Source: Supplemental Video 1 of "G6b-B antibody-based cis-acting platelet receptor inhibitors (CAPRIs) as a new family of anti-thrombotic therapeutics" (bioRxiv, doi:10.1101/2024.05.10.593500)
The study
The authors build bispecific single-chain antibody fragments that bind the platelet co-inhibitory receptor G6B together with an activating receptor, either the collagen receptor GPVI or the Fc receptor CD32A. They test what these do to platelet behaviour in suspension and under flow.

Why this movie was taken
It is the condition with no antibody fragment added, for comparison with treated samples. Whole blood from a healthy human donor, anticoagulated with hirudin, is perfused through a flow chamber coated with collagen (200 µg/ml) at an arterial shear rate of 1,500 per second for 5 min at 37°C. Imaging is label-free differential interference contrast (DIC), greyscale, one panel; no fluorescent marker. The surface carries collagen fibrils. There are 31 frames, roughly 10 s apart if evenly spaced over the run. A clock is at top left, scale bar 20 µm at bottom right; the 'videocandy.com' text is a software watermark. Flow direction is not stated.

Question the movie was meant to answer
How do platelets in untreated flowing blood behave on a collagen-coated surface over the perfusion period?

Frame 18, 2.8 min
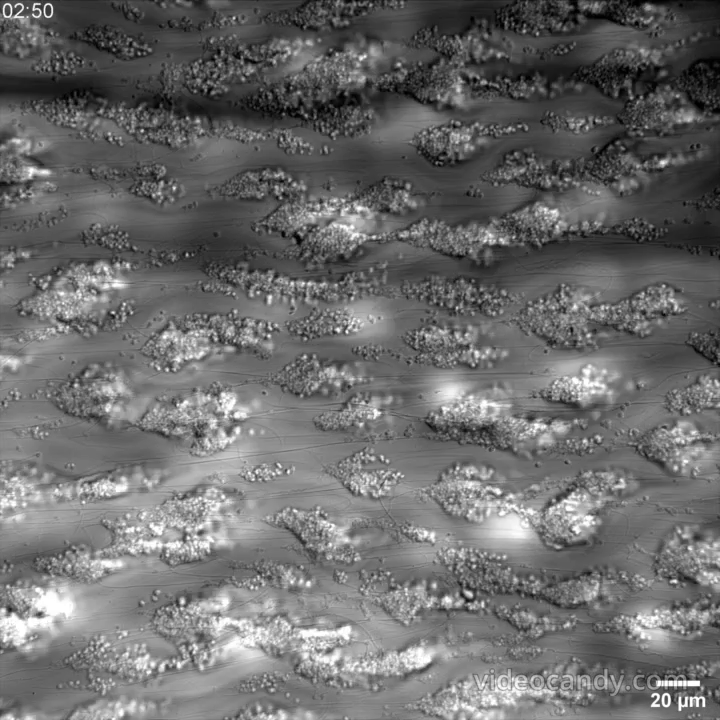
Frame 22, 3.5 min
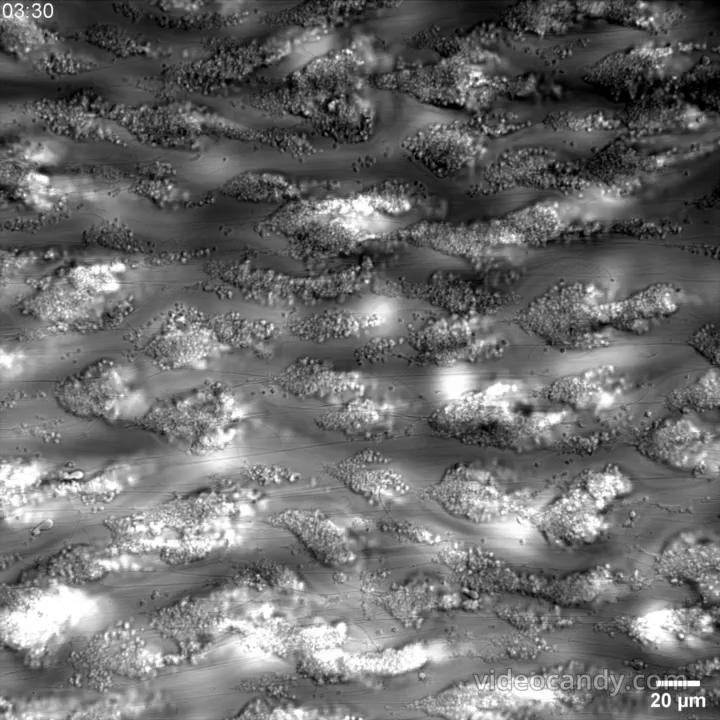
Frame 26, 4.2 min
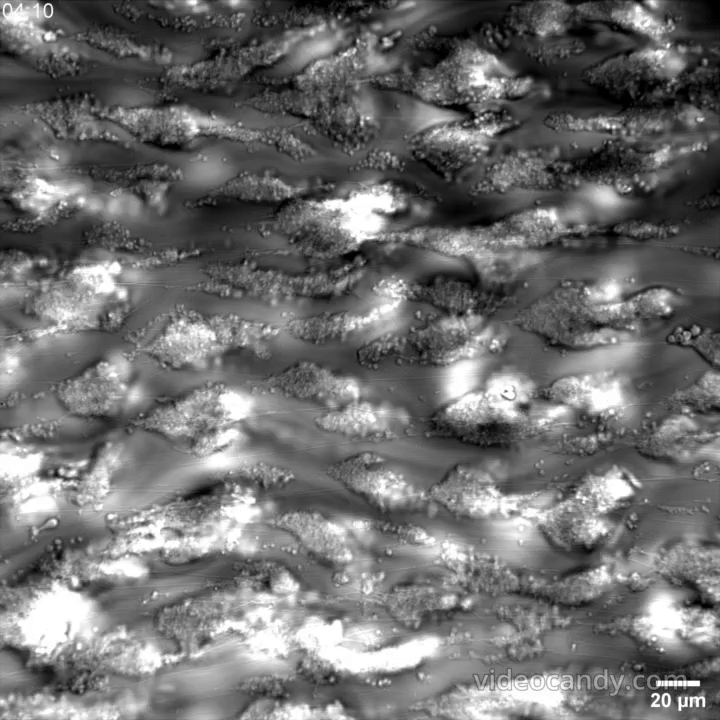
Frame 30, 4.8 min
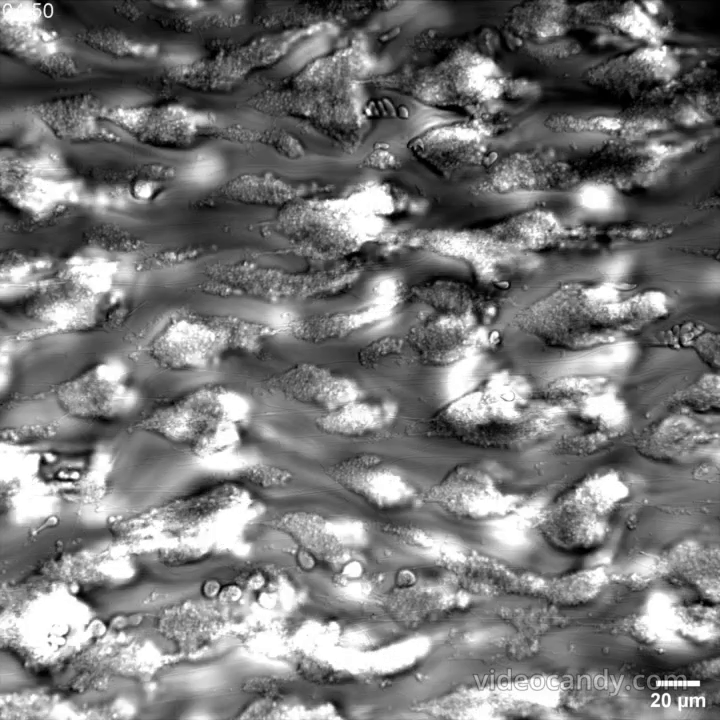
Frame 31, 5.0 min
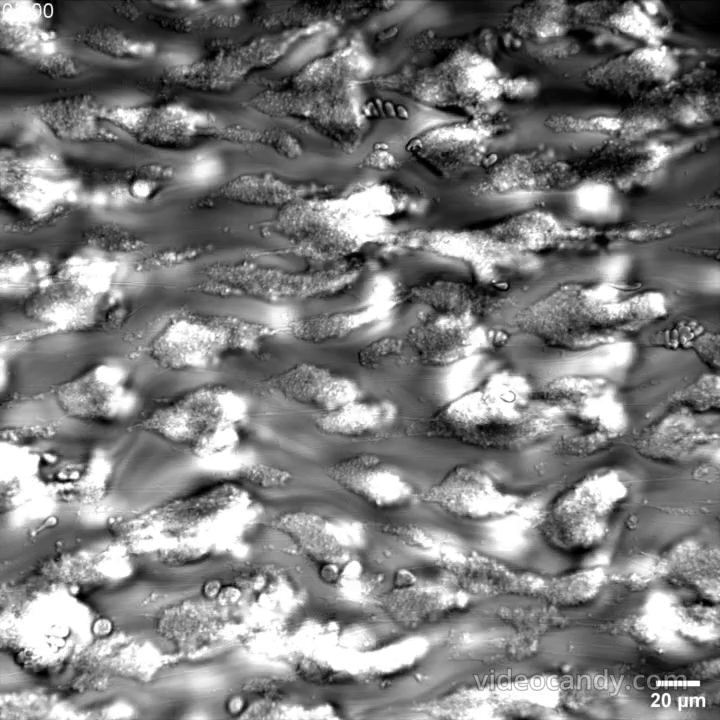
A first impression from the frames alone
A rouleau-like stack appears within about ten seconds where one cell had lodged. Frames: a single round cell sits behind the thrombus at 4.5 and 4.7 min. By 4.8 min a short stack of about four or five parallel disc-like cells lies at about the same place, and it persists at 5.0 min. Established: red-cell rouleaux form at low shear and are dispersed by high shear. Inference: the stack would act as a local shear sensor, marking a nearly stagnant wake inside a chamber run nominally at 1,500 per second, with the first cell perhaps serving as a seed. Such wakes could retain ADP and thromboxane.

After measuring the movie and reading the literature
Red cells line up beside a clot
Late in one run, about four red-cell-like discs arrived one after another and lined up loosely side by side in a gap next to a platelet clot; similar rows or clusters formed at three other sites counted, so they look more like cells caught in gaps than a marker of stagnant flow behind a clot, although flow speed was never measured.

What cannot be tested comes first: the discs carry no label, and frames 10 s apart give no flow speed. Red-cell identity is inferred from shape and size, and low shear is not shown.

What is seen is a row that builds up. At the reported site there was no cell at 4:20, one at 4:30, two at 4:40 and about four at 4:50 and 5:00. Local contrast rose from 12.8 to 36.5 while an open lane stayed at 8-9. Drift and repeated frames do not explain it. The first reader missed the second cell, so the jump was smaller than stated.

The packing is loose. Bands at this site are 3.4 to 5.9 um apart, against about 2 to 2.5 um in a tight rouleau (established). Against my reading, a few gaps elsewhere are tight: 2.0 um in the second main-movie cluster and 2.0 to 2.4 um in Video 8. A loose rouleau is therefore not excluded.

The wake idea has a problem. Cells folded over left-hand thrombus tips suggest flow from left to right, which puts the reported row in the lee. Yet an earlier, larger cluster grew against the left tip of another thrombus, and in Video 8 two rows sit in gaps between thrombi. Four of four counted sites adjoin thrombi, but they were chosen because they held cells. Sheltered gaps, rather than wakes alone, fit best.

Do fibrils hold the cells? Their straight edge lies within 3 px of an early line at 4 of 4 sites, with 2.1 expected by chance (p 0.01), and at 3 of 4 with lines seen just before arrival, 1.0 expected (p 0.04). The reported stack fails the second version, being 9 px off. Sites were chosen after looking, so this is a hint.

Across movies, clear rows appear in 1 of 5 others, lodged cells without rows in 2 of 5, and almost none in 2 of 5. One of those two has sizeable thrombi, so thrombus size alone does not predict rows. Each condition is one movie.

The source paper deals only with platelets in the text passages, legends, Fig. 6A, Fig. 6B and supplementary passages examined. Nearest in print is red-cell entrapment by platelet islands under arterial flow; VWF strings also collect mainly stressed red cells. What remains new is modest: the stepwise, edge-aligned filling of gaps in thrombin-blocked blood.

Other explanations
(a) True fibrinogen-dependent rouleau in a stagnant wake, about 20%. For: parallel discs, lee position, plasma present, hirudin leaves fibrinogen; some gaps are tight, 2.0 um in stack 2 (frame 30) and 2.0-2.4 um in Video 8 (frame 28). Against: most gaps are 3.4-6.8 um at all sites measured, wider than the roughly 2-2.5 um of tight rouleaux (established), and the cluster at a left tip is not in a wake if flow is left to right. Loose rouleaux are not excluded. (b) Adhesion to platelets, VWF or collagen without low shear, about 15%. Published VWF binding mostly needs stressed cells and falls at 10 dyn/cm2. (c) Overall slowing of flow: cannot tell; a syringe pump argues against it. My lane-gradient ratio (20 falling to 4-7) cannot settle it, because static fibrils and growing thrombi also change it; the fall itself does not favour steady flow. (d) Focus or display artefact, under 3%. (e) Seeding by the first cell: cannot tell; in Video 8 part of a row left between frames 28 and 29.

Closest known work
Nearest: PMC13453558 (2026; passages opened). Same: whole blood at 300-3,500/s, platelet islands 'begin entrapping red blood cells' at 300 and 1,000/s. Differs: fibrin-forming blood; no cell-by-cell row described in the passages read. PMC6053440 (passages opened): red cells cluster on VWF strings under flow; mostly stressed cells, 1.5-2 dyn/cm2, no platelet thrombi. PMC5554189 (passages opened): rouleau contact shapes; reversible, broken by physiological shear. PMC8384252 (passages opened): no match. PMC5332109 (abstract only): calcium-loaded red cells adhere to VWF. Left as new: only the stepwise, edge-aligned filling of gaps by single red cells in thrombin-blocked blood.

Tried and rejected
One-step appearance: rejected, two cells at 4:40. Row only in wakes: not supported (cluster at a left tip; rows in gaps between thrombi). Uniformly tight rouleau: disfavoured, though some gaps are 2.0-2.4 um. 'Needs large thrombi': not claimed, because Video 6 has sizeable thrombi and almost no red cells. Fibril rail: chance test suggestive, failed at the reported stack with pre-arrival lines. Lane ratio as a flow test: invalid. Not run: automated red-cell counts in all movies; blind site choice. Video 8 has no scale bar; the main-movie scale was assumed.

